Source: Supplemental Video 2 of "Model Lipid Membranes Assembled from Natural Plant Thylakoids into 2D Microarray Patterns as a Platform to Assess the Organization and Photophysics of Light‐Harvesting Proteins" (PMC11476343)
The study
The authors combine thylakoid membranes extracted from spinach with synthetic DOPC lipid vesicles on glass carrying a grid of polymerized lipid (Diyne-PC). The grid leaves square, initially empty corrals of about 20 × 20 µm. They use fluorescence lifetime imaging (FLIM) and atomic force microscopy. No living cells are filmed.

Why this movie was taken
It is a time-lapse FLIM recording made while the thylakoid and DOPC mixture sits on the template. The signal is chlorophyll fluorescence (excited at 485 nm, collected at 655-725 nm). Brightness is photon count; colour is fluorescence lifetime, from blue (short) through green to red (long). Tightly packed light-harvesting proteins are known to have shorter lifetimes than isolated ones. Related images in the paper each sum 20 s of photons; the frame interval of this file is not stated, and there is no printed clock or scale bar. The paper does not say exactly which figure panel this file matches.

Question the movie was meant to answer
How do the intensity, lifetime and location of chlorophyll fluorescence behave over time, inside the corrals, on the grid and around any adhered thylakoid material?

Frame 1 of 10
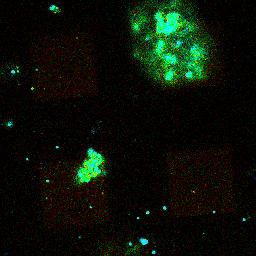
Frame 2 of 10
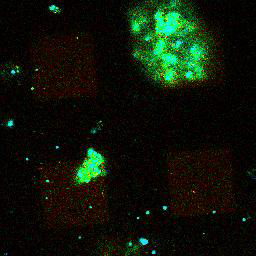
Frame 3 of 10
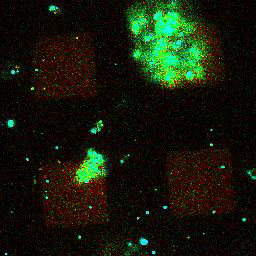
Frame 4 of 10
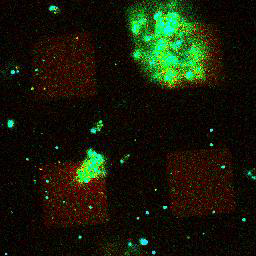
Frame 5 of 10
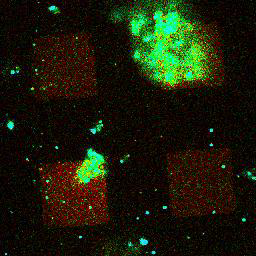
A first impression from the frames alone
The piece brightens and lengthens in lifetime only over the corral, apparently by more than the adjacent bilayer strip could add. Seen: in the close-up, dim gaps between clumps over the corral fill with bright intermediate-lifetime signal from about frame 3, while the part over the grid stays dim, patchy and short-lived. The strip beside the piece gains a weaker, long-lifetime glow. Inference: if bilayer simply ran beneath the piece, the gain should resemble the strip's in size and lifetime. The apparent excess could be stacks loosening and becoming less quenched where they meet bilayer, or extra membrane spreading under the piece. Settling of the whole piece should brighten both sides. This questions the notes' preference for simple overlap.

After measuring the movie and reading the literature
Glow over the corral is mostly bilayer overlap
Where a thylakoid lump over a corral is thin enough to measure, its brightening and longer fluorescence lifetime are mostly what the neighbouring bilayer would add, while its dense parts are too saturated to say whether the stacked membranes also loosen.

The decisive test, subtracting raw photon decays, cannot be run on a clipped, colour-coded movie. I decoded brightness as counts and hue as lifetime, because counts times lifetime should add if two layers overlap. Parts of the result go against a pure overlap account and are given below.

The lifetime change is real. The large piece stays at 2.1-2.8 ns over the grid but goes from about 2 to about 3 ns over the corral, switching at the corral edge. The brightness claim is wrong for one side: the left grid margin gained 2.44 counts at unchanged short lifetime, mostly by frame 3, while the upper margin gained 0.45.

In the dimmest pixels over the corral, 3 of 3 pieces in two movies gain about what open bilayer gains: 2.37 against 2.25 (right strip) or 3.34 (bottom strip), 3.19 against 3.13, and 4.68 against 4.53. Overlap predicts those pixels within 0.13-0.50 counts; loosening alone, with counts rising in proportion to lifetime, falls short by 1.7-3.8. Hence overlap is the main cause in thin regions.

Three measurements limit this. First, the centre of the large piece gained 0.80 counts more than the right strip, so an excess exists there. Its lifetime, 2.18 ns with a wide interval of 0.51-3.29, resembles the piece itself (2.40 ns), and most appeared by frame 3. It looks like thylakoid settling or arriving, as on the left grid margin, rather than unquenching; that cause is inferred. Second, at 4-7 counts the other two pieces depart from overlap (7.01 observed, 7.75 predicted; 8.10 and 3.74 ns observed, 8.46 and 3.22 predicted), and loosening fits their counts as well or better. Clipping and movement may explain this, but I have not shown it. Third, the dimmest bins read 0.07-0.20 ns longer than predicted. In the main piece above 4.5 counts the models cannot be separated, and dense clumps remain untested.

The source paper already describes the main effect: two lifetime populations, long-lifetime signal 'underneath' thylakoids, adhered pieces as reservoirs, and a graphic with proteins moving 'into underlying lipid bilayers'. Fig 4 shows the experiment. S7C shows that over preformed bilayer thylakoids stay short-lived, and S8 that lipid precedes protein. The nearest outside paper opened, PMC6135645, shows lipid unquenching LHCII aggregates, the precedent for loosening. What remains is a check in 3 pieces that mostly supports the authors; the proposed loosening is neither needed in thin regions nor excluded in dense ones.

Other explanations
(1) Stacks loosening and becoming less quenched: about 10% as a substantial contributor. Alone it fails in the dimmest bin of 3 of 3 pieces. In main-piece bins above 4.5 counts the two models are indistinguishable (7.45 observed; 7.10 overlap, 6.88 loosening), and in 2 of 2 other 4-7 count bins loosening fits counts as well or better. Not excluded there.
(2) Extra thylakoid membrane settling, spreading or arriving: a real secondary contribution, about 80% likely. Central excess of 0.80 counts at 2.18 ns and left-margin gain of 2.44 at 2.47 ns, both mostly early. It cannot supply the longer lifetime.
(3) Denser hybrid bilayer near the source: possible. Bottom strip exceeds right strip by 1.09 [0.38-1.87] at 2.97 ns, a mixed lifetime that could be piece edge. The right strip is flat (2.16-2.32), so no gradient is seen there.
(4) Focus or gain change: not sole cause; most static grid particles and the upper margin change little.
(5) Display clipping contributes to gaps looking filled.

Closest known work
PMC11476343 (source, opened): same system and the same two-layer account; it does not test additivity inside one piece. PMC6135645 (opened, passages): LHCII aggregates on mica ~0.25 ns lengthen to 0.6-0.9 ns with lipid; precedent for loosening, but purified LHCII and no corral edge. PMC11427787 and PMC9986866: abstracts only, not opened; FLIM of dye self-quenching in bilayers. Left as new: only the additivity check in 3 pieces, which supports the source paper.

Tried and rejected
Drift. Global gain as sole cause (a few particles, e.g. at (9,124), do nearly double). Nonlinear colour map: exponents 0.7-1.4 keep strip and interior close. A lower cap of 9.35 counts did not remove the misfit of the 4-7 count bins, though clipped cores in the main movie average 9.6. Using the bottom strip alone as source overpredicts the main piece (5.28 vs 4.31; 6.75 vs 6.09). My earlier statement that any extra short-lifetime count is rejected holds only for pooled bins and is withdrawn for the centre. Bright cores (above 7) are unusable. Not run: photon-by-photon decay subtraction and confocal or AFM sections (no raw data); numerical match of Fig 4e to this file (by eye inconclusive).

